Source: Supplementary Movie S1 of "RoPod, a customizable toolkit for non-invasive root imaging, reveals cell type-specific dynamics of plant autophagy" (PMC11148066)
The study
The authors developed RoPod, a 3D-printed chamber with a built-in microscopy cover glass, plus a cultivation protocol, so that Arabidopsis roots can be grown, treated and imaged in the same vessel.

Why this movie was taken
To compare seedlings in the chamber with seedlings in standard square Petri plates. Wild type (WT, left of the white vertical line) and the autophagy-deficient mutant atg5-1 (right), both carrying GFP-ATG8, were sown on 0.5×MS agar. These are whole-seedling photographs; no fluorescence is shown. Top panel: RoPod v24, with lanes to guide single roots and arcs to steer emerging roots into them. Middle: plate with seeds on the cut edge of the agar, for growth under the medium. Bottom: plate with seeds on the agar surface. Images were taken hourly on the automated SPIRO platform with 16 h light per day and separate day and night camera settings. The printed clock runs from 0 h to 138 h. Scale bar 1 cm.

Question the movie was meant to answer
How do germination and root growth of the two genotypes compare across the three growth conditions?

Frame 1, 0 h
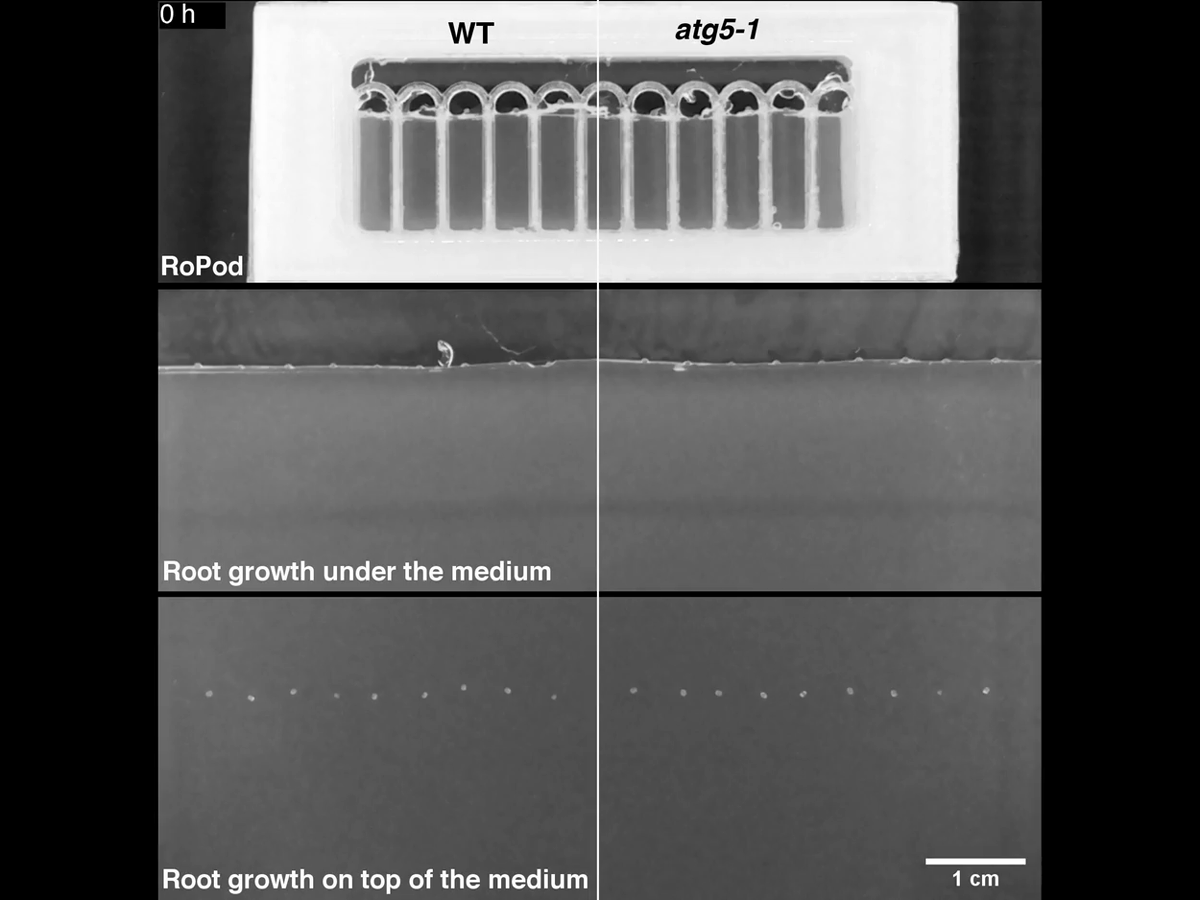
Each Arabidopsis seed holds a dormant-looking but complete embryo, fed by oil and protein stored mainly in its cotyledons. After imbibition, embryo cells take up water and expand while the surrounding endosperm weakens, until the radicle breaks through. The root then lengthens as its tip meristem supplies cells that expand in the elongation zone, and columella cells sense gravity and steer it downward. In atg5-1, loss of ATG5 blocks the conjugation of ATG8 to lipid, so cells cannot build autophagosomes normally or recycle their contents through the vacuole. In other work, such mutants grow nearly normally when well fed but suffer under carbon or nitrogen starvation. The comparison therefore asks whether the defect alters germination or early root growth, and whether growing inside agar, on its surface or in the chamber changes the answer.

At 0 h the seeds have not visibly germinated. On the agar surface, nine seeds of each genotype sit as compact, separate grains with no radicle, and those on the cut edge are small bumps with no root in the agar below. The RoPod lanes are also free of roots, although the arcs and ragged agar hide most seeds there. Both genotypes thus start from a comparable pre-emergence stage.

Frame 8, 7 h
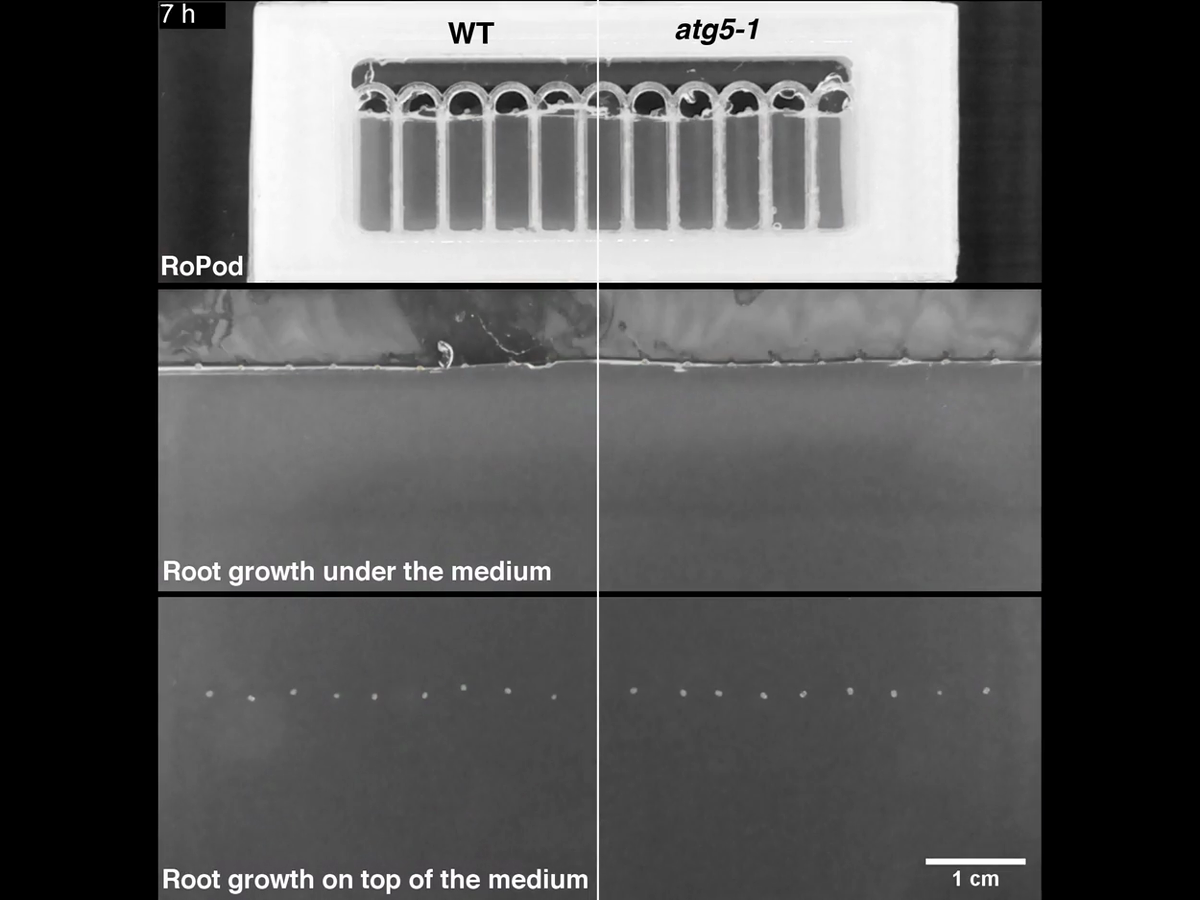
No seed of either genotype visibly germinates in these seven hours. The nine wild-type and nine atg5-1 seeds on the agar surface remain compact grains without a radicle, and no root enters the agar below the cut edge or the open RoPod lanes. The broad shading in the agar at 7 h follows a change in illumination and is not root growth.

The embryos are probably active despite this stillness. In other work, imbibed Arabidopsis seeds spend many hours restarting respiration, translating stored and new mRNAs, and repairing DNA and membranes. Gibberellin signalling then overcomes abscisic acid, loosening embryo cell walls and weakening the endosperm. None of this can be seen at whole-seed scale, so the movie cannot yet show whether losing ATG5 affects it. It shows only that neither genotype, in any growth condition, has a visible head start.

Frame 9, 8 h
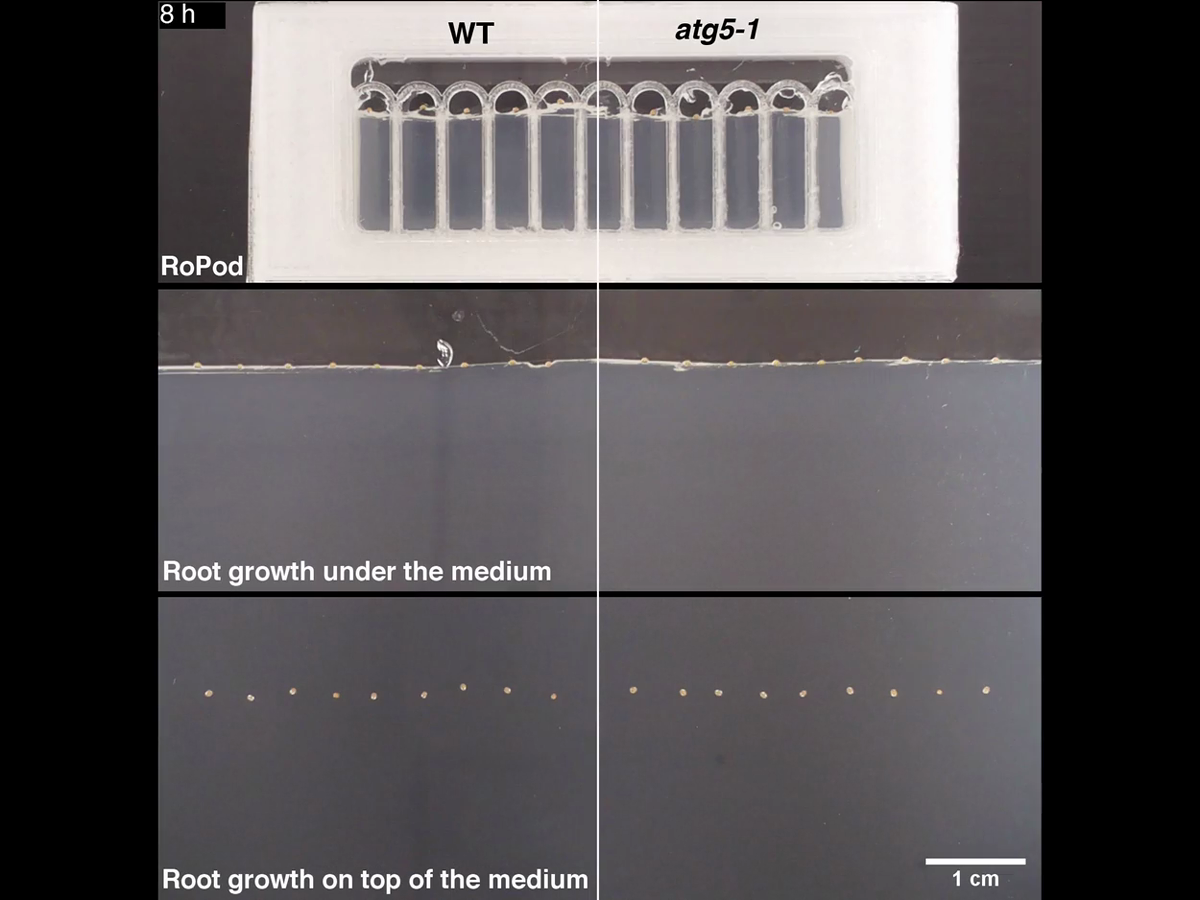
Neither genotype germinates between 7 and 8 h. The wild-type and atg5-1 seeds on the agar surface stay compact and in place, those along the cut edge send no root into the agar, and the RoPod lanes remain empty. The overall change in appearance fits a switch from night to day imaging, so it says nothing about growth. It does make several seeds visible at the agar surface beneath the RoPod arcs, also without a clear radicle.

The embryos are probably entering a light period. In other work, light converts phytochrome B to its active form, which promotes degradation of the germination repressor PIF1 and shifts the hormone balance toward gibberellin and away from abscisic acid. Seeds already exposed to light may need little further signal, and an hour is too short to expect radicle emergence as a response. No effect of losing ATG5 is visible yet.

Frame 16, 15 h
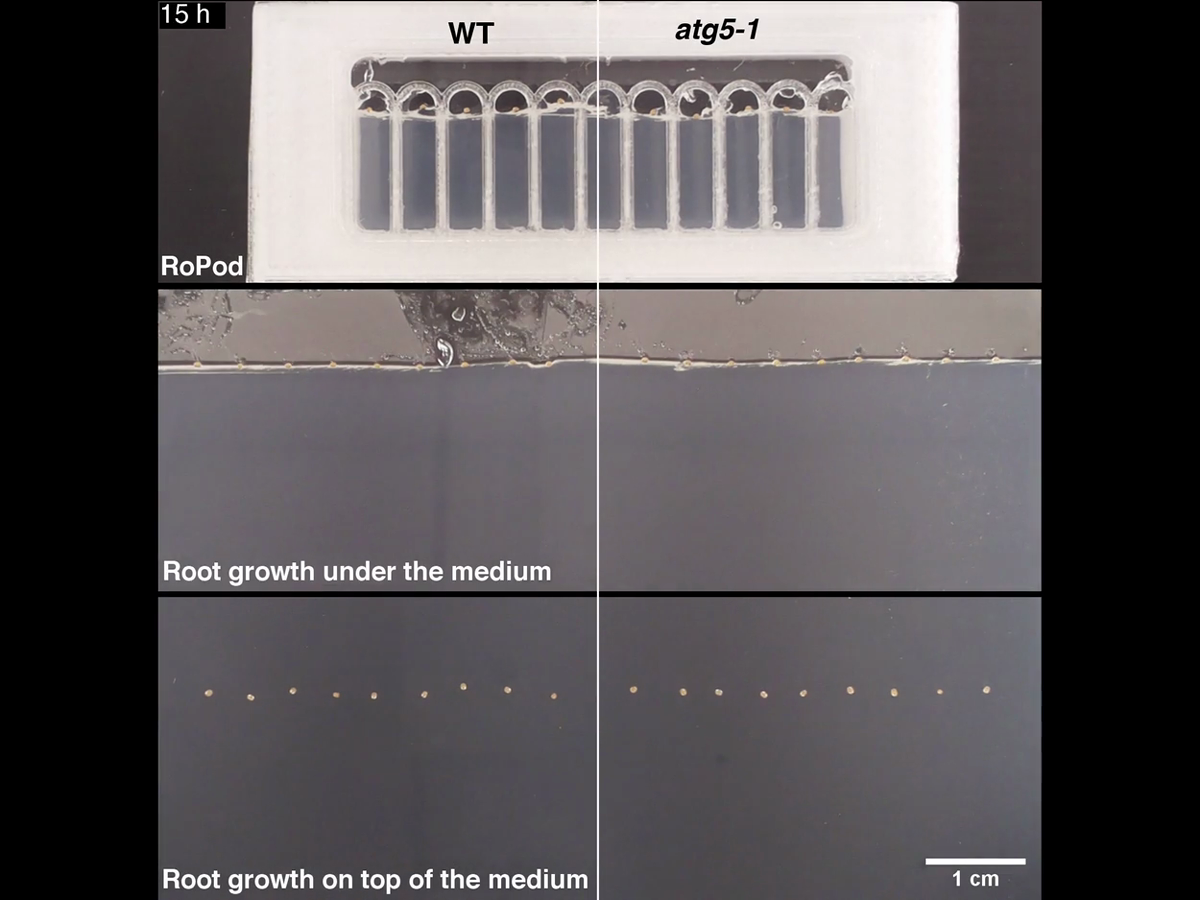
Both genotypes are still in the pre-emergence phase at 15 h. The wild-type and atg5-1 seeds on the agar surface have kept their positions and compact outline, with no radicle showing, and no root has entered the agar below the cut edge or the RoPod lanes.

The embryos have probably finished most of their water uptake and lie on the hydration plateau. In other work, the seed coat splits first and the radicle then breaks the weakened endosperm, commonly a day or more after Arabidopsis seeds move to germination conditions. A split coat would be hard to resolve here. The bulk of stored oil is broken down around and after radicle emergence, so any need for autophagy in early nutrient supply may not have arisen yet.

The pale film and droplets building up above the cut edge are probably condensation from the moist agar, not root hairs or fungus; they suggest that these seeds sit in humid air.

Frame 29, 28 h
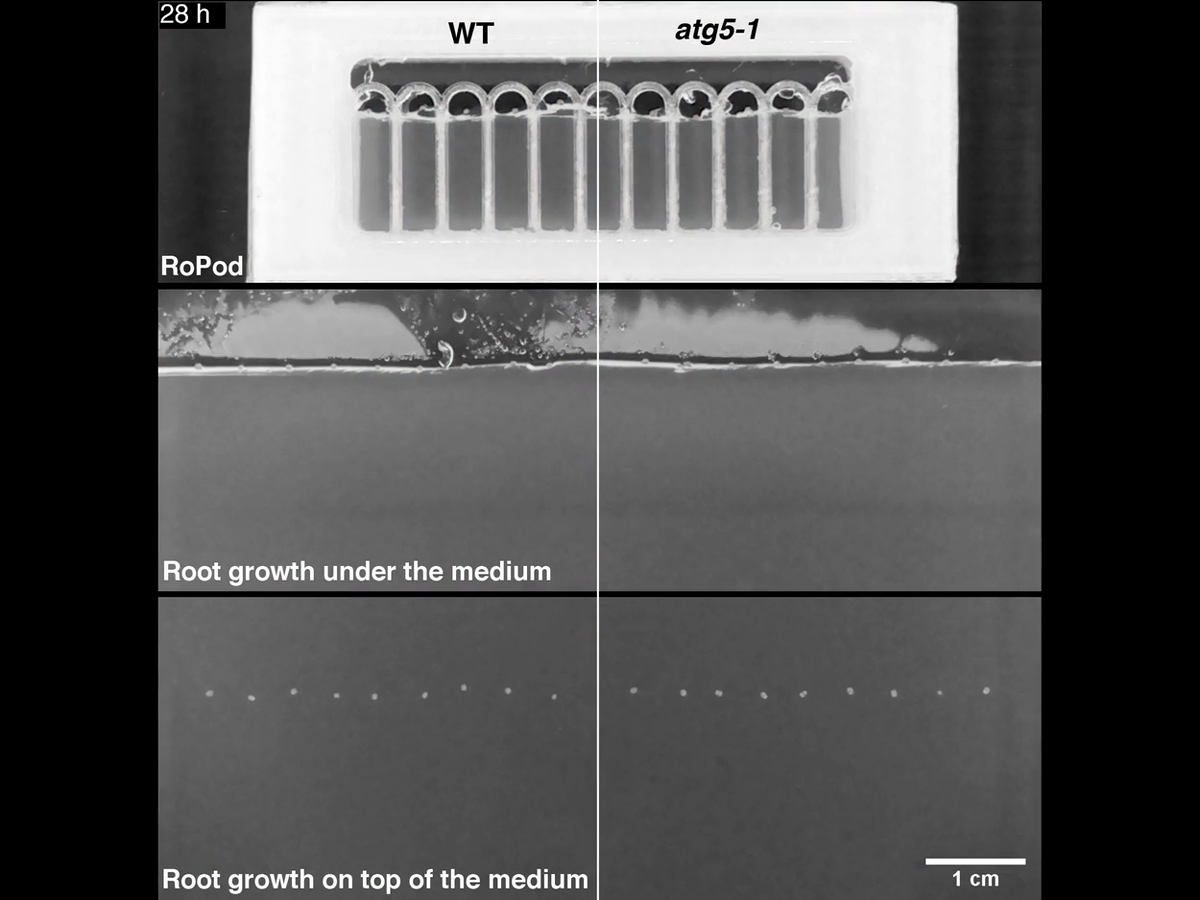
The embryos of both genotypes have passed through their first full light period without visibly germinating. The switch from day to night imaging falls between 22 and 24 h, about 16 h after the switch to day, so the seeds are now several hours into darkness. Wild-type and atg5-1 seeds on the agar surface remain compact and in place, and no root has entered the agar below the cut edge or the RoPod lanes. Slight differences in seed outline are too small to call a split coat or radicle tip.

Darkness need not halt the embryos: in other work, once phytochrome has triggered the gibberellin response, seeds go on to germinate without further light. They are probably still softening the endosperm around the radicle. With no radicle out in either line, losing ATG5 has had no visible effect on germination timing so far.

The film above the cut edge retreats and re-forms within hours, supporting condensation rather than fungal growth.

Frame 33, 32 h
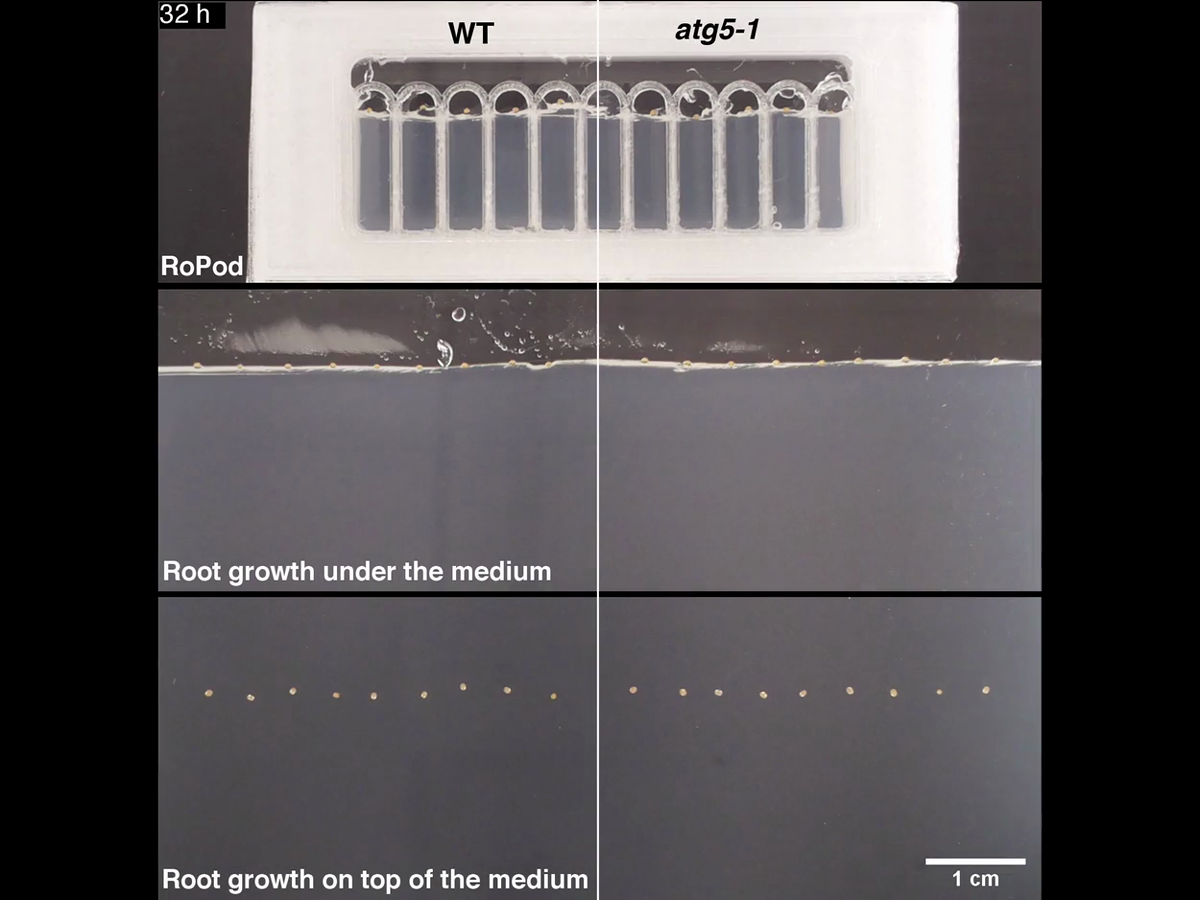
The embryos of both genotypes end their first full night still enclosed: no wild-type or atg5-1 seed on the agar surface shows a radicle, and no root has entered the agar below the cut edge or the RoPod lanes. Day imaging returns between 31 and 32 h, 24 h after its first onset, so the seeds are probably entering their second light period.

Several surface seeds of both lines look partly pale and partly tan, but the same seeds carried the same bright patches in the first light period, at 8 h. The pattern is therefore glare on a wet coat, not evidence that the seed coat has split over the paler endosperm. Splitting may have begun without being resolved here. Inside, endosperm weakening and the growth force of the embryo now probably set the timing of emergence. Neither line is visibly ahead, so losing ATG5 has caused no detectable difference up to this point.

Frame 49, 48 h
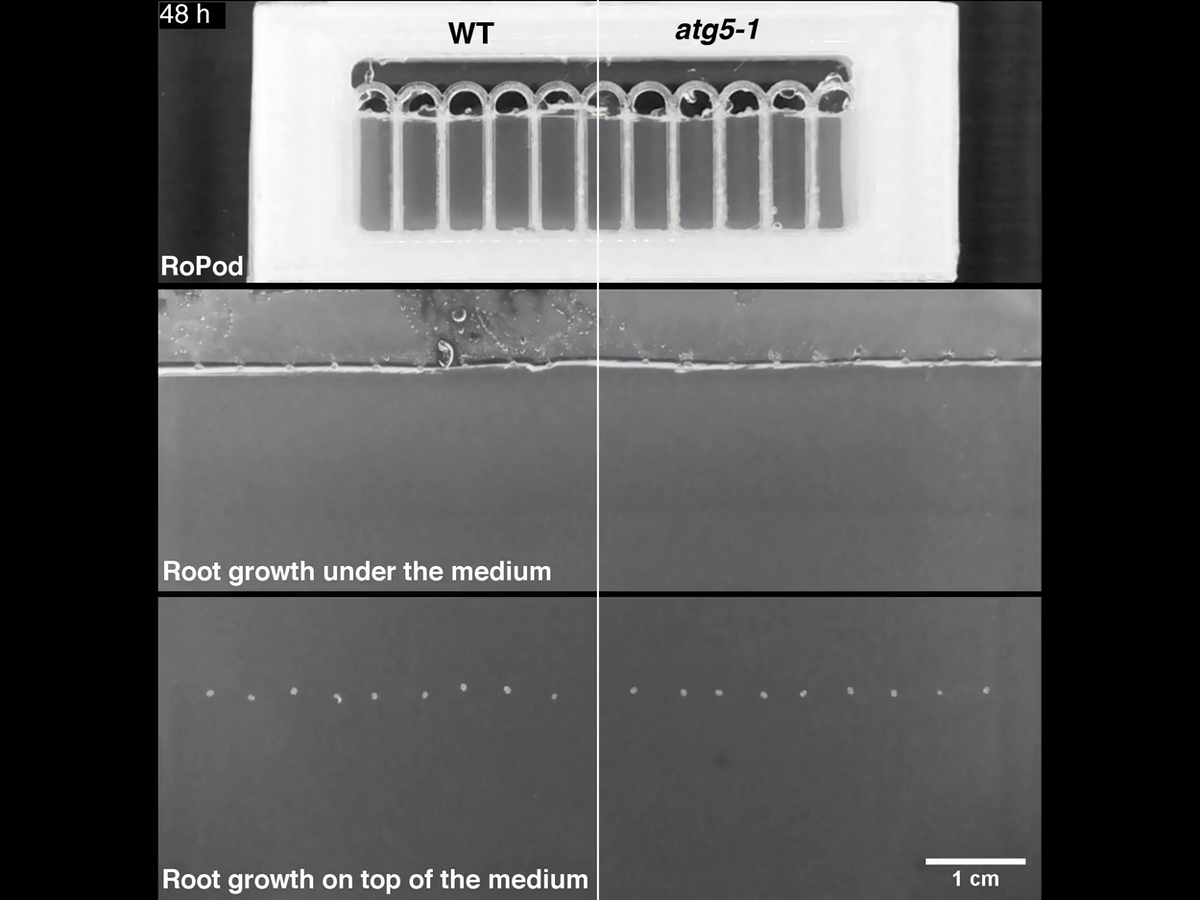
The first embryo has broken out, during the second light period. The fourth wild-type seed on the agar surface gains a pale corner by about 42-43 h, shows a distinct radicle tip by 45 h, and by 48 h carries a curved radicle roughly as long as the seed. In other work, endosperm rupture comes from elongation, rather than division, of cells between the radicle and hypocotyl [PMC8219041], and radicle cells divide only after germination is complete [PMC4810365]. The first downward curve could be early gravitropism or simply the direction in which the radicle left the seed; by 48 h the tip is already bending back to one side.

The other wild-type seeds and all nine atg5-1 seeds on the surface show no clear radicle, and no root has entered the agar below the cut edge or the RoPod lanes. One seed leading by a few hours is within the normal scatter among siblings, so it does not show that losing ATG5 delays germination. The small clusters above many cut-edge seeds appear along with the returning moisture film and are probably droplets, not emerging organs.

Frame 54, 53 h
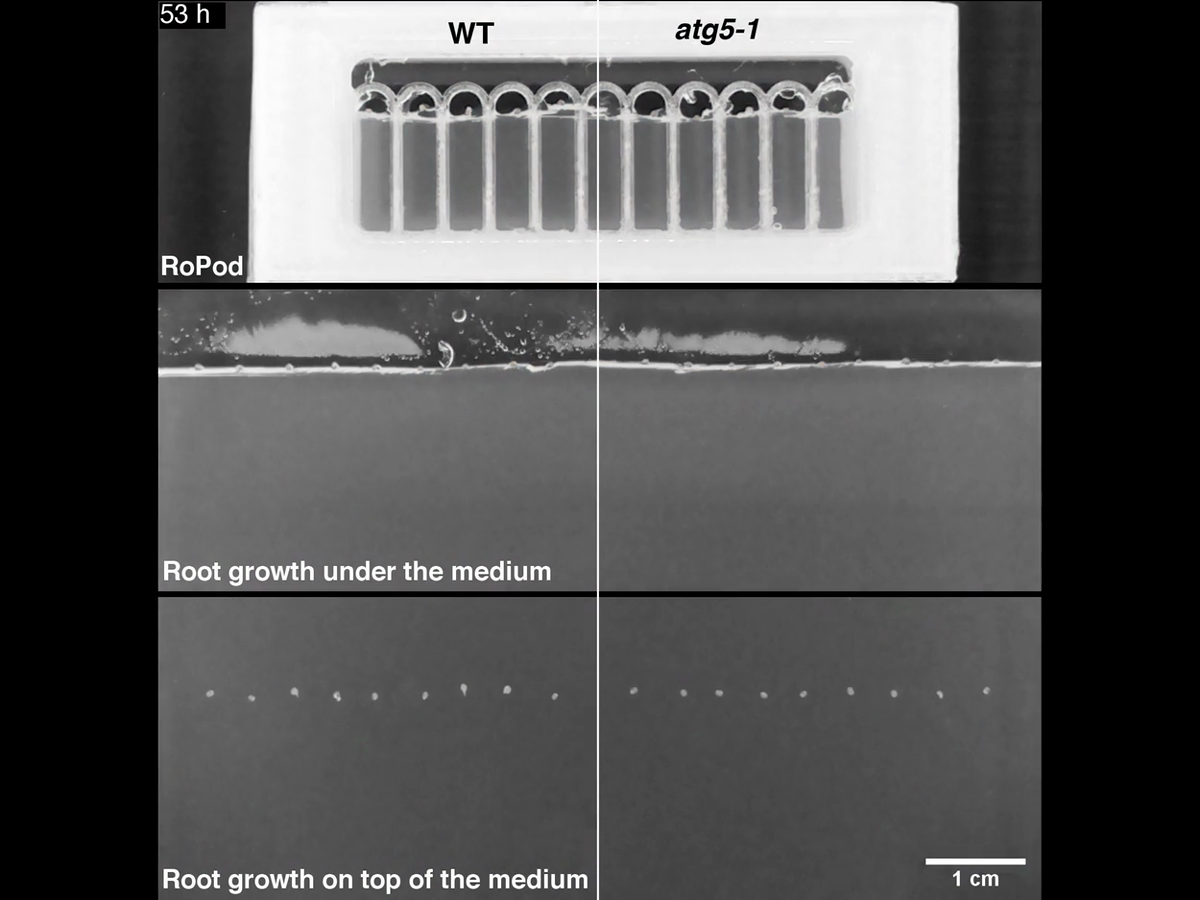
Germination is spreading to a few more embryos of both genotypes, though most seeds still show no radicle. On the agar surface, the third and seventh wild-type seeds have gained a small downward point as the radicle pushes through the endosperm, from about 50-51 h. The eighth atg5-1 seed begins to elongate at 50-51 h and by 53 h carries a bent tip as long as the seed, making it the first mutant to germinate there. The fourth wild-type radicle bends back on itself from 48 to 52 h and by 53 h lies curled up against its own seed. Its tip has probably failed to grip the agar, so growth coils the axis instead of driving it downward.

By the earlier light cycle, the seeds are now in their second night, so these embryos are probably expanding their radicle cells on stored reserves, without photosynthesis. Wild type leads slightly, but a few seeds cannot establish a delay caused by losing ATG5.

No root has entered the agar below the cut edge or the RoPod lanes. The film above the cut edge shrinks steadily, as expected for drying condensation.

